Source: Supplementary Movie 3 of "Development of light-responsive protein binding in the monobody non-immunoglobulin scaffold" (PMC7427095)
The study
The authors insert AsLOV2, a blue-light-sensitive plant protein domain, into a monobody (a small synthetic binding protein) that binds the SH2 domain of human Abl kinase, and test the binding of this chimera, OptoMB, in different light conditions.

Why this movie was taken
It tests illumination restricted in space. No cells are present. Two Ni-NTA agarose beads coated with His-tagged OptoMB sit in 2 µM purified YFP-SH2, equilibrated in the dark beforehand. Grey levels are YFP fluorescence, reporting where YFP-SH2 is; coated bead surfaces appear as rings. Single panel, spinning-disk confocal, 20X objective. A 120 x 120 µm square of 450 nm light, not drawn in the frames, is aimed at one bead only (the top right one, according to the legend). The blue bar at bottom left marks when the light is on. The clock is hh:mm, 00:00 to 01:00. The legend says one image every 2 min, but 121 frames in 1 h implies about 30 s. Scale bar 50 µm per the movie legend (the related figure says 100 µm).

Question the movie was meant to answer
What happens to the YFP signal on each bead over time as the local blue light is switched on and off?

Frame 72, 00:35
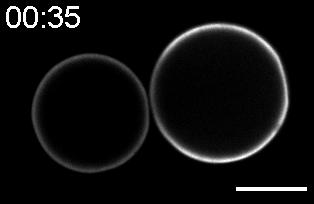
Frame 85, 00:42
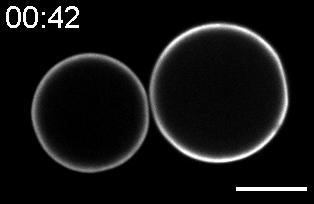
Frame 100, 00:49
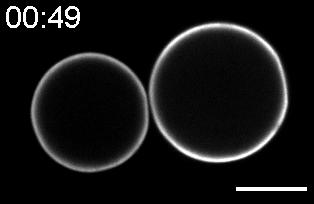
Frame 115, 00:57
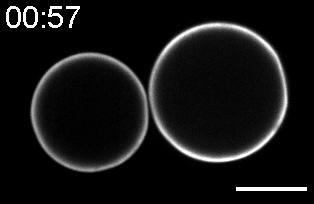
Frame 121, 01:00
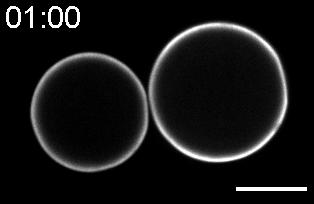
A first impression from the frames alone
The illumination pattern remains as an imprint after 25 minutes of darkness. Frames: at 01:00 the smaller bead and the near side of the larger bead are still mid-grey while the top and bottom arcs of the larger bead are near-white, although all began saturated. The residual deficit thus follows the earlier loss, within one bead as well as between beads. Established: LOV reversion takes about a minute, so lit-state OptoMB should be gone. Inference: either reloading is very slow where sites were emptied, or blue light left a dose-dependent lasting change such as damaged LOV, shed OptoMB, or bleached YFP-SH2 still occupying sites. This would limit repeated use, for example in light-controlled purification.

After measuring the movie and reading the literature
Lit bead areas refill only partly in darkness
In one movie, the parts of two protein-coated beads that blue light had emptied of their fluorescent partner refilled only partly in 25 minutes of darkness; slow supply of partner to densely coated beads is the likeliest main reason, but some lasting loss of binding sites is not excluded.

OptoMB should release YFP-SH2 in blue light and catch it again in the dark. The first reader saw that the lit area stays dimmer after 25 minutes of darkness. In this one movie, with one light cycle and two beads, that is real. The lit small bead falls to about a tenth of its ring signal and ends at 51-56%; the neighbour's facing side ends at 54-58%, its other sectors outside the square at 80-83%. On that neighbour, final level follows earlier loss (r=0.97). The start is saturated, but an unsaturated shoulder gives the same order and excludes a large enough starting difference. Fig. 2d explains the geometry: the light box was on the left bead and clipped the right one, contrary to the movie legend.

The cause was not tested, and the decisive tests (longer darkness, several cycles, sparser coating, labelled OptoMB) cannot be run on these files. The evidence is split. The emptied areas are still brightening in the last five minutes, but ever more slowly: the small bead's ratio to the unlit arc gains 0.007, then 0.004, then 0.002 per minute, and a free fit levels at 0.67, which favours some lasting loss. The near side levels at 0.81+-0.08 and fits full return equally well. Models with and without site loss fit equally badly.

For slow reloading, the companion paper reports that fully coated beads take about an hour to load in the same assay, against ten seconds when sparse, and proposes local ligand depletion. These beads too were coated to saturation, and resin capacity suggests that sites rival the YFP-SH2 available (inference). Against it, that explanation predicts a near-linear rise, whereas here a fast phase of 2-3 minutes precedes a slow tail. Refilling is slightly slower at the contact, as limited supply predicts, but ring overlap confounds this. Bleaching adds a general deficit: one light-insensitive control bead loses 19% in 36 minutes.

Evidence from cells is also mixed. One cell returns to its starting rim-to-cytosol ratio after two of two light periods, while the population curve in Fig. 5d drifts upward with broad spread.

I therefore give slow supply about 50% and lasting loss about 40% as the main cause. The paper shows the partial recovery but does not plot it, and calls control rapid and reversible. Supplementary Fig. 2a has no dark recovery. New is only the quantified mask-shaped, incomplete refilling in this movie.

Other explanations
Lasting, dose-dependent loss of usable sites (damaged LOV or shed OptoMB) as a main part: about 40%. For: deceleration towards ~0.67 on the small bead; end level follows earlier loss (r=0.97). Against: near side fits full return equally well; 1 of 1 cell returns to its rim/cytosol ratio after 2 of 2 light periods (1.225, 1.206, 1.206; 0.94 in light), but cells differ in dose, chemistry and attachment. Population data in Fig. 5d go the other way: mean dark cytosolic level rises to about 112% then 120% (>=10 cells, broad SD, read by eye), which is compatible with incomplete return.

Bleached YFP-SH2 still occupying sites: about 5%. Against: dark koff ~0.01/s and light empties these sites; rebinding could prolong it.

Unequal start hidden by clipping: about 3%; shoulder excludes a large enough difference.

Drift or focus: about 2%. Beads drift 3.5-8 px; radii change <=0.6 px.

Residual activation by the YFP imaging laser (probably 488 nm, inference) would lower the ceiling everywhere, so it does not by itself draw the pattern.

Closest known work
PMC7426870 (opened): companion OptoNB paper. Same: AsLOV2-based binder on Ni-NTA agarose beads, soluble fluorescent target, ~1 h loading at full density, attributed to local target depletion. Differs: nanobody/mCherry, loading on light, near-linear rise, no masked light. Left as new here: incomplete dark refilling that follows a light mask within one bead, with a two-phase time course. Its Supplementary Fig. 4c was not visible to me.
PMC7427095 (source, opened): shows the partial recovery images without quantifying them.
PMC8239496, PMC6399385 and PMC11151830: abstracts' openings only, not opened; leads only.

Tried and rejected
Peak heights (clipped; replaced by integrated and shoulder measures). Straight-line extrapolation of the late slope to ~2 h: withdrawn, because the rise decelerates. Illustrative reaction-diffusion runs with intact sites left 0.16-0.69 after 25 min of darkness when ligand was limiting, but emptied far too fast (0.01-0.04 at 10 min vs about 0.47 observed), so they no longer count as support; the wider search did not discriminate either. Movie 2 control halo as a bleaching gauge (1.02, does not follow the bead). Small-bead depth profiles before about f20 (contaminated).

